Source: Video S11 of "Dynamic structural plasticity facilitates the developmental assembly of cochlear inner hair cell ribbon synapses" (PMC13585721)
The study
The authors film short-term organotypic cultures of the early postnatal mouse organ of Corti and track ribbon precursors, the presynaptic structures of IHCs, relative to postsynaptic densities (PSDs) and the cell membrane.

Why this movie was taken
It belongs to the part following individual precursors in relation to separate synaptic contacts. Untreated culture. Magenta: virally expressed RIBEYE (ribbon precursors). Cyan: PSD95-HaloTag with a fluorescent ligand; outlined cyan shapes are rendered PSD surfaces. Gray: IHC membrane (ChR2-YFP), which points to the Ai32-VC-KI-PSD line with RIBEYE-tdTomato and JF646 ligand; line and exact age are inferred. Lines are precursor tracks, rainbow-coded for time (blue early, red late); white dots are probably tracked positions. Single 3D view, with an overview of many tracks (scale bar 4 µm) and a closer view of one track (2 µm). Triple-color stacks took 70-80 s each, over up to about 90 min. The printed time reads 1:29:25 in the first frame and 1:23:18 in the last, so it does not simply run forward.

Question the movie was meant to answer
How does a single ribbon precursor move over time, and where is it relative to the labelled PSDs?

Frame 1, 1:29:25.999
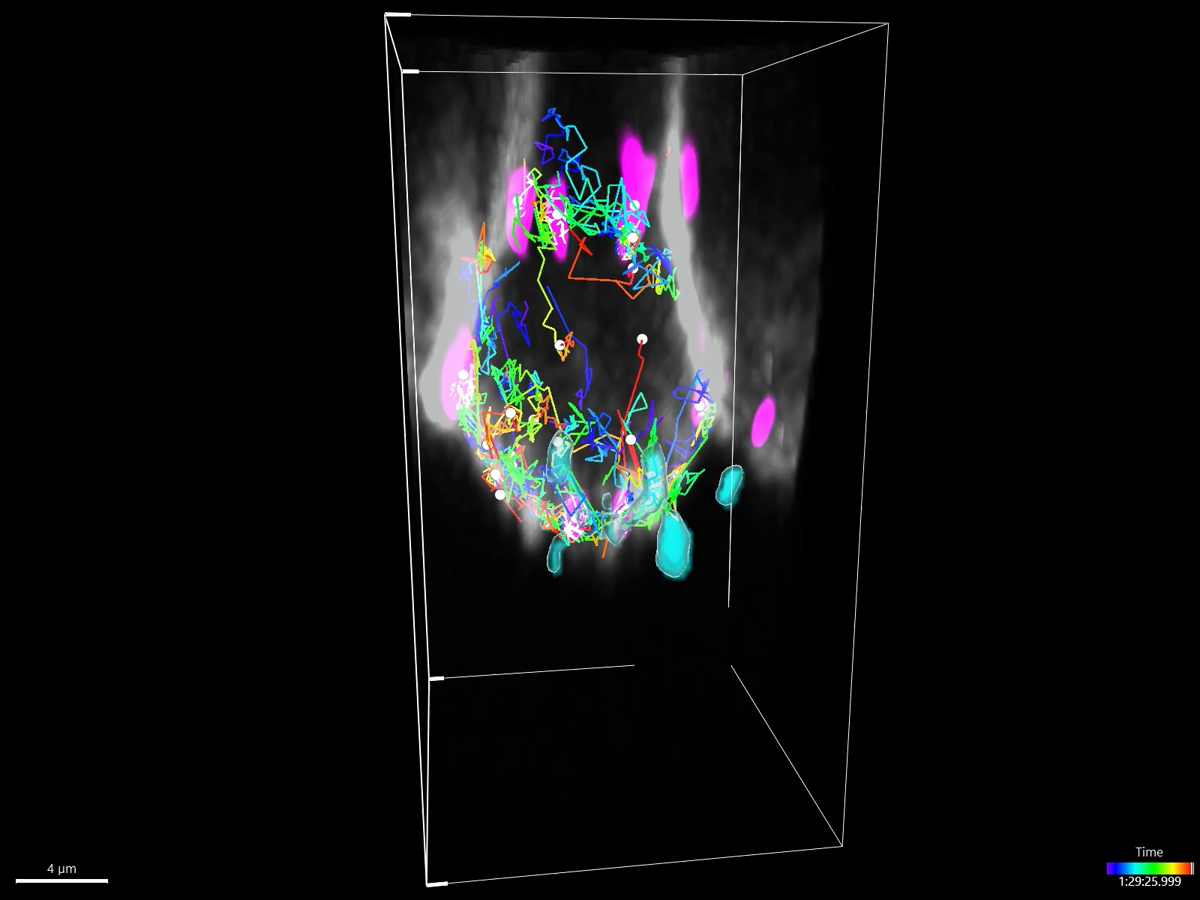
The inner hair cell builds its ribbon synapses by delivering RIBEYE-containing precursors to its basolateral membrane, where afferent fibres of spiral ganglion neurons make contact. A mature ribbon holds glutamate vesicles close to release sites, opposite a PSD95-rich density in the afferent bouton. In developing hair cells, other work shows that precursors travel partly along microtubules, and that they can fuse and split before the excess is pruned to roughly one large ribbon per contact. This experiment asks how an individual precursor moves, and whether it stays at one PSD or visits several.

At this late clock time, the tracks summarise nearly 90 minutes of movement. Precursors have been mobile throughout the lower cell, and their paths crowd along the membrane and at the basal pole, where most labelled PSDs lie. Many paths are tangled and local, suggesting confinement or tethering, whereas a few contain long, straighter runs, including a late one leading away from the base into the cell interior. Traffic is therefore not purely toward synapses. The sparsely crossed centre is probably the nucleus, with crossing paths passing in front of or behind it. Precursors and PSDs that overlap in this projection are not necessarily in contact.

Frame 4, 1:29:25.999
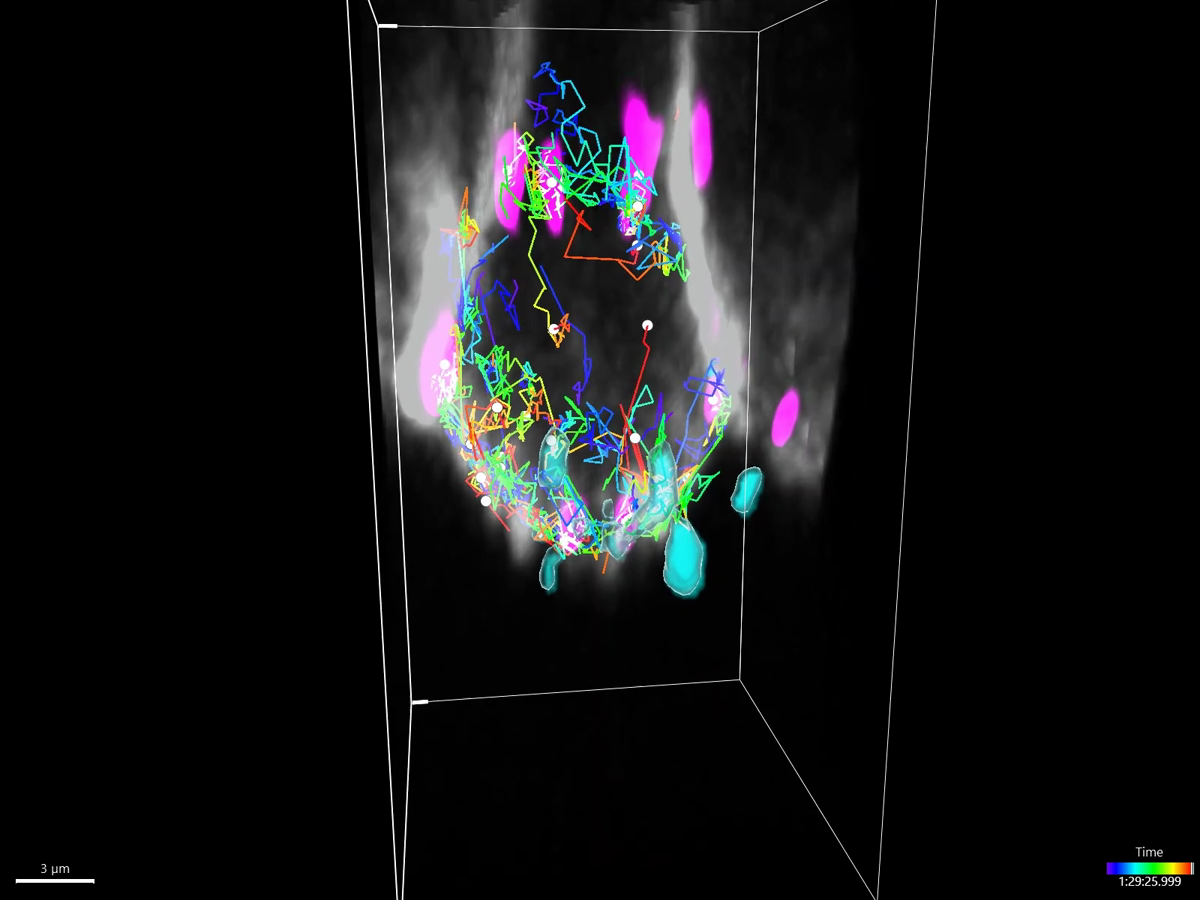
The clock does not advance, so the hair cell's state is unchanged and only the viewpoint moves closer. No precursor movement can be read from this interval.

The closer view does show that precursors can switch between modes of movement and travel in both directions along the cell. One left the cluster above the probable nucleus midway through the recording, ran toward the base, then spent its later steps in a small tangle level with the nucleus. Another made its late run the opposite way, away from the PSD-rich base. A run followed by local wandering would fit motor-driven transport along a microtubule and then detachment or tethering, though with stacks 70-80 s apart, a straight segment could hide pauses or a tracking mislink.

Large RIBEYE bodies above the nucleus have no labelled PSD beside them, so precursor material also accumulates away from contacts, possibly as a reserve or partly through viral overexpression.

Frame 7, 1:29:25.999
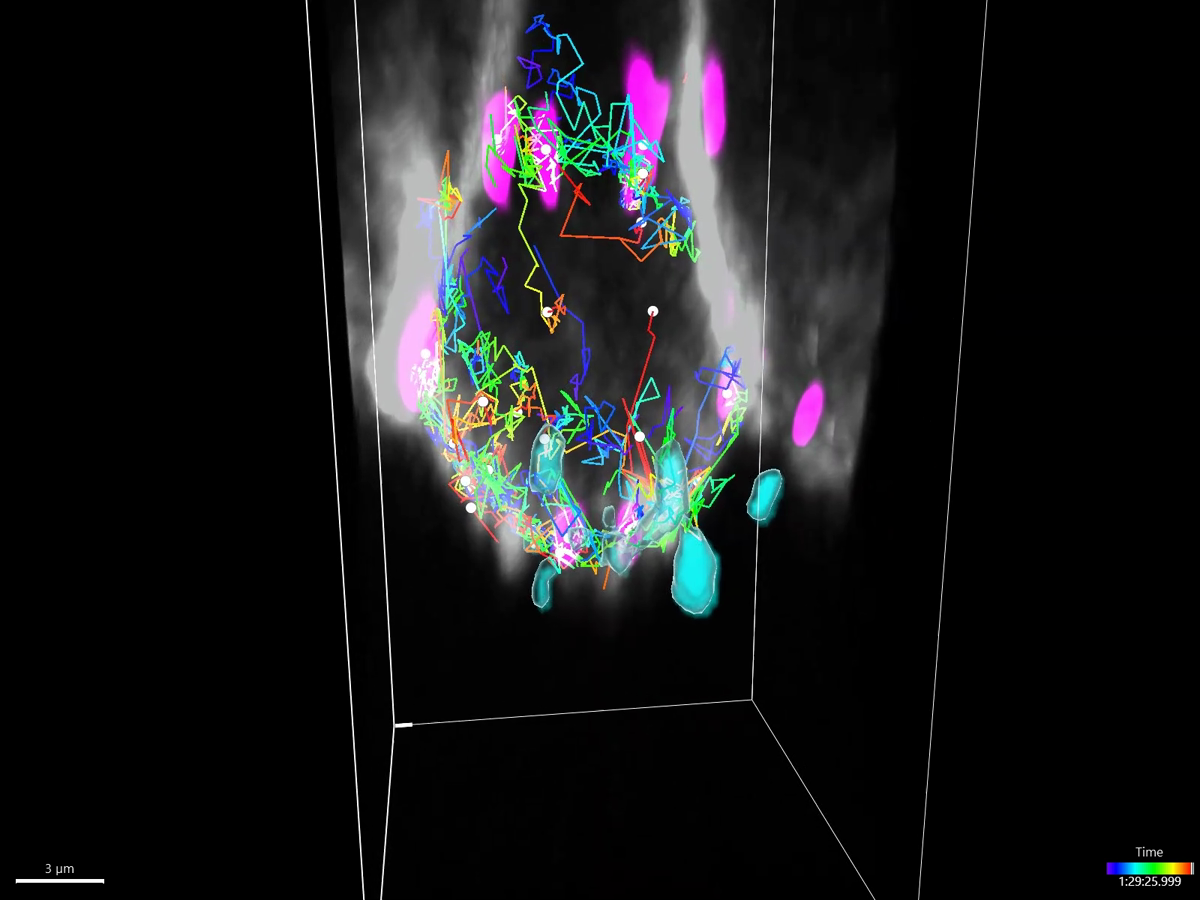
The hair cell has not moved on in time: the clock stays at 1:29:25 and the tracks keep the same shapes while the view closes in, so this interval shows no new transport.

The closer view sharpens one contrast. At the basal pole, paths from early and late in the recording overlie one another, so precursors kept moving through this zone rather than filling it once and falling quiet. Along one flank, precursors wandered just as locally where no PSD is outlined now. The outlines show only this single time, whereas the tracks span the whole recording, so a contact could have been beside that flank path when the precursor was there. Confinement on either side therefore cannot yet be assigned to a synapse. Attachment at a contact, membrane anchoring, crowding or a local microtubule network could each hold precursors in place.

I should qualify my earlier "large RIBEYE bodies": most are stretched roughly the same way, as are several PSDs, which probably reflects axial blur. Their true size, and any precursor-PSD contact along that axis, is therefore uncertain.

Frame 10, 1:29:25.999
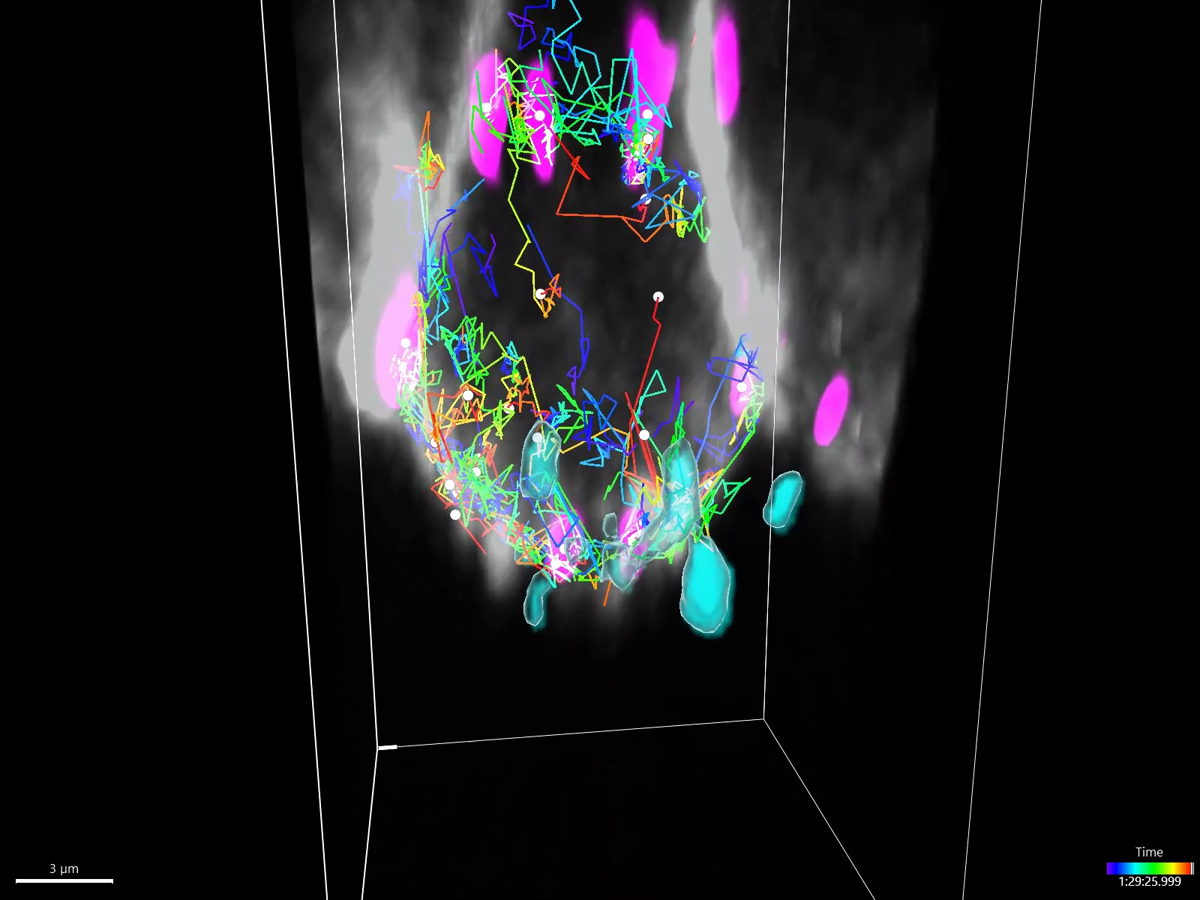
The hair cell is still held at clock 1:29:25, and the precursor tracks keep their shapes as the view moves in, so this interval adds no transport.

The nearer view does give a sense of scale. The precursor that left the PSD-rich base late covered about 2-3 µm in its longest straight segment, judged against the scale bar in projection. If that is one step between stacks, its mean speed was a few tens of nm per second. Kinesin motors in vitro move at several hundred nm per second, so a brief motor-driven run with pauses, or a slow one, would be enough. Its track ends at this late time, so whether it turned back toward a PSD remains unseen.

The PSD lying away from the cell's flank has no tracks reaching it, and the RIBEYE body in the adjacent tissue is untracked. Both probably belong to a neighbouring hair cell, so missing tracks there do not show that its precursors were immobile.

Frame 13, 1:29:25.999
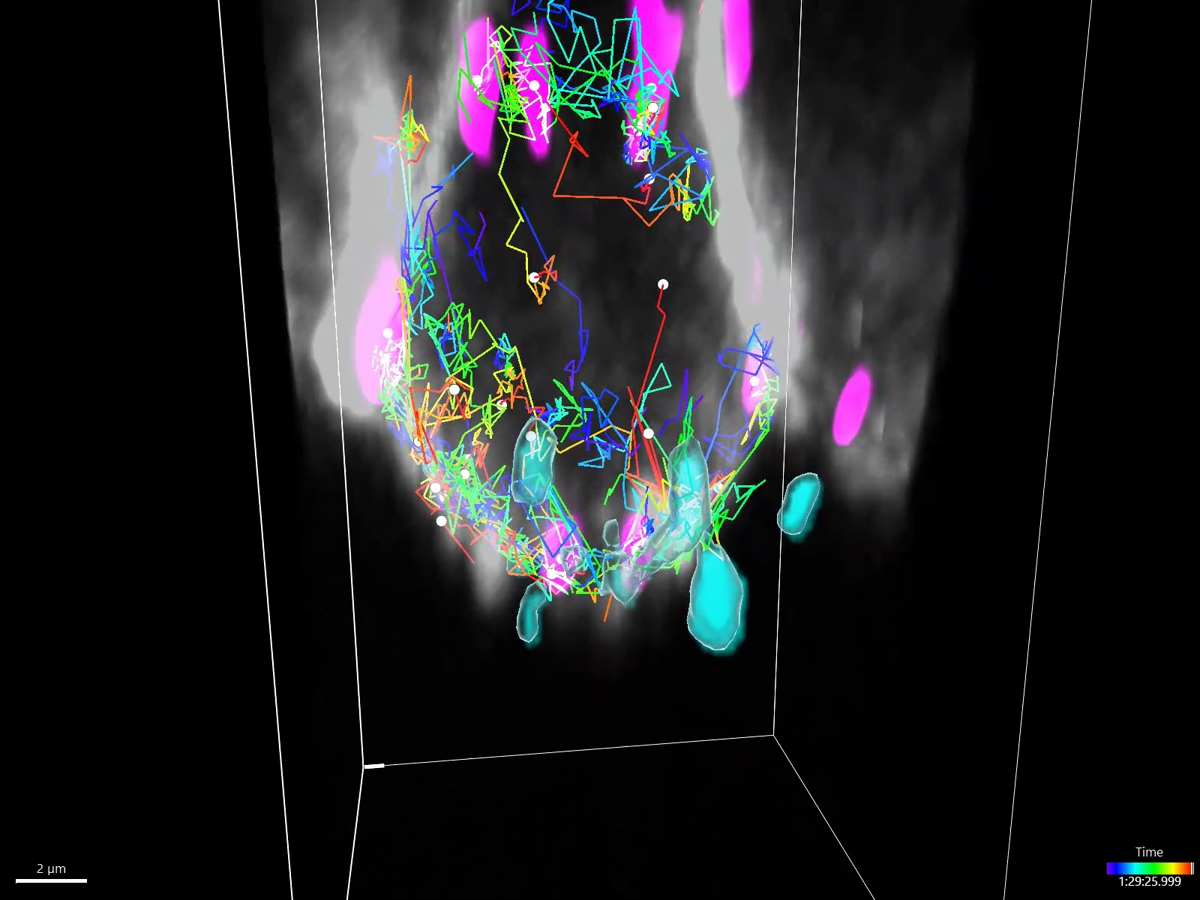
The hair cell remains at clock 1:29:25, and the precursor tracks keep their shapes as the view moves in, so no new transport can be read here.

The nearer view does bring out a different late behaviour beside the elongated basal PSD. Several late segments run almost parallel between the edge of this PSD and a point roughly 1.5 µm toward the cell interior, where one tracked position sits. If they belong to a single precursor, it shuttled repeatedly toward and away from the synaptic zone rather than being captured on arrival. Opposing motors, or a loose tether that keeps being pulled back, could produce this. Two neighbouring precursors whose identities the tracking swapped would leave a similar fan, so shuttling is only a possibility.

Above the probable nucleus, another late path runs mainly across the cell for about 2 µm, so precursor movement is not restricted to the apex-to-base axis.

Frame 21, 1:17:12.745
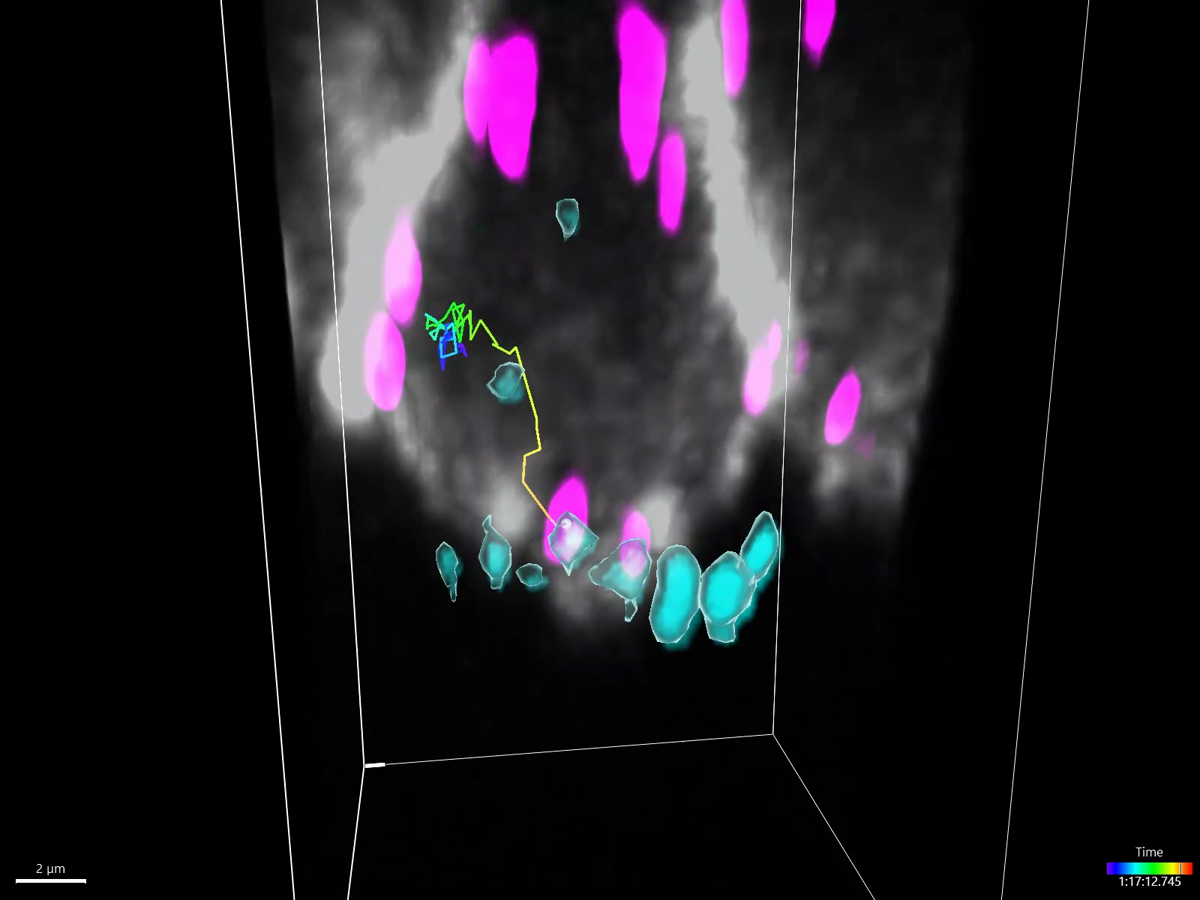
The hair cell is now shown about 12 minutes earlier, with one precursor singled out, and this precursor switches from local wandering to delivery. Its track spends the early and middle recording tangled within about 1.5 µm beside one flank, then descends roughly 5 µm over several minutes to the base. It ends where a RIBEYE body overlaps a PSD. The long wait suggests tethering or confinement, and the later directed steps fit release onto a microtubule, probably motor-driven. The path also passes a second PSD in projection, but depth is needed to tell whether it came close. Whether it docked, or fused with RIBEYE already there, is unresolved.

Just before the jump back, while the clock still read 1:29, a second precursor was isolated beside it. That one also wandered and then descended to the base, but early, and its later positions stay clustered there, so departures need not be synchronised and arrivals can last.

PSDs are arranged differently here than at 1:29, through remodelling, drift or segmentation, so contact during the flank wandering has to be judged from the PSDs present at that time.

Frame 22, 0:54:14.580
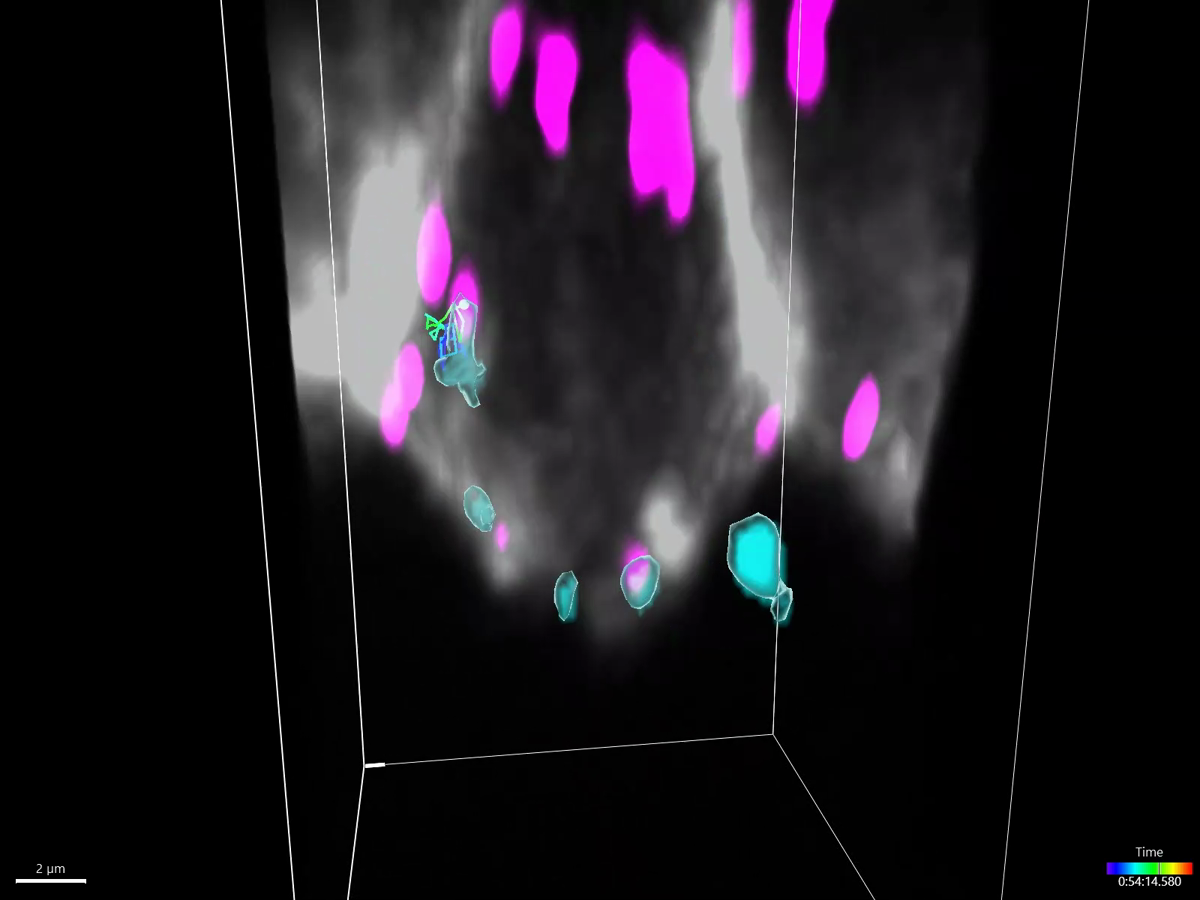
The clock has gone back 23 minutes, to before the descent, and the precursor is probably associated with a PSD on the hair cell's flank. It sits beside the membrane, with its tracked position inside a RIBEYE body that the upper part of the PSD outline overlaps. By 1:17 that site has no RIBEYE body, while one marks the track's end at a basal PSD. In forward order, this suggests a precursor leaving one contact for another, perhaps after a tether loosened and a motor engaged. Projection overlap cannot prove that it was docked at either PSD.

The basal PSD nearest the later endpoint has no RIBEYE body here, so the large body seen at 1:17 is probably the arriving precursor. A small RIBEYE body does lie beside a PSD about 1.5 µm from that endpoint, toward the flank, so a merger on arrival is not excluded. A neighbouring basal RIBEYE-PSD pair is present at both times, suggesting a more stable contact.

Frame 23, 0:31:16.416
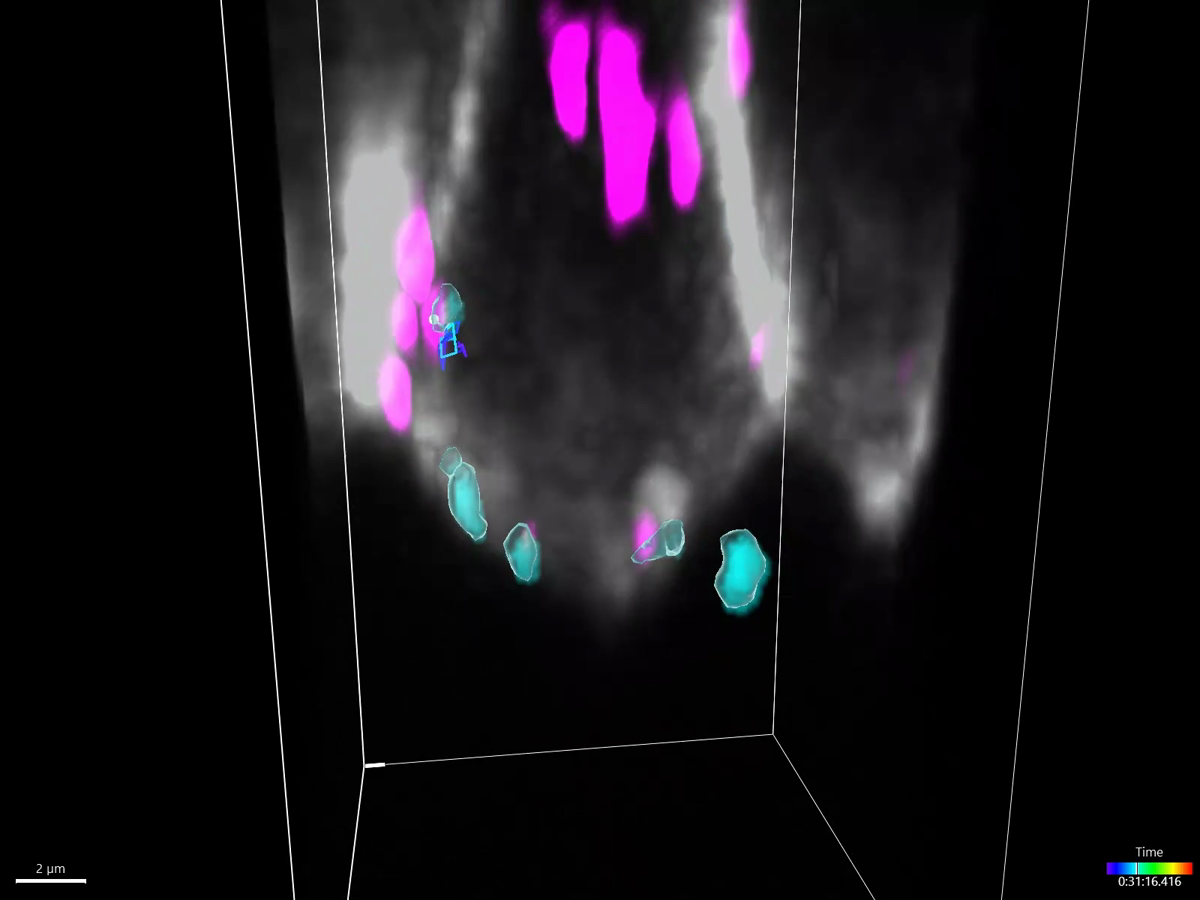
In another backward step of 23 minutes, the precursor is already at the hair cell's flank, its tracked position at the edge of the PSD outline and against RIBEYE signal. Read forward, it stayed within about 1.5 µm of this flank site from 31 to 54 minutes. This supports prolonged local retention, probably by a tether or confinement, before the later descent.

The precursor and PSD did not keep a fixed arrangement: the PSD's main mass lies above most of the early track here but mostly below the precursor at 54 minutes. A loose association would fit, but basal landmarks also shift by roughly 1 µm, so drift or cell deformation may contribute to the apparent wandering.

The neighbouring basal RIBEYE-PSD pair is present here too, strengthening the case for a stable contact. The other basal PSD, near the later destination, has faint RIBEYE at its edge, so an arriving precursor could have met a small amount of RIBEYE already there.

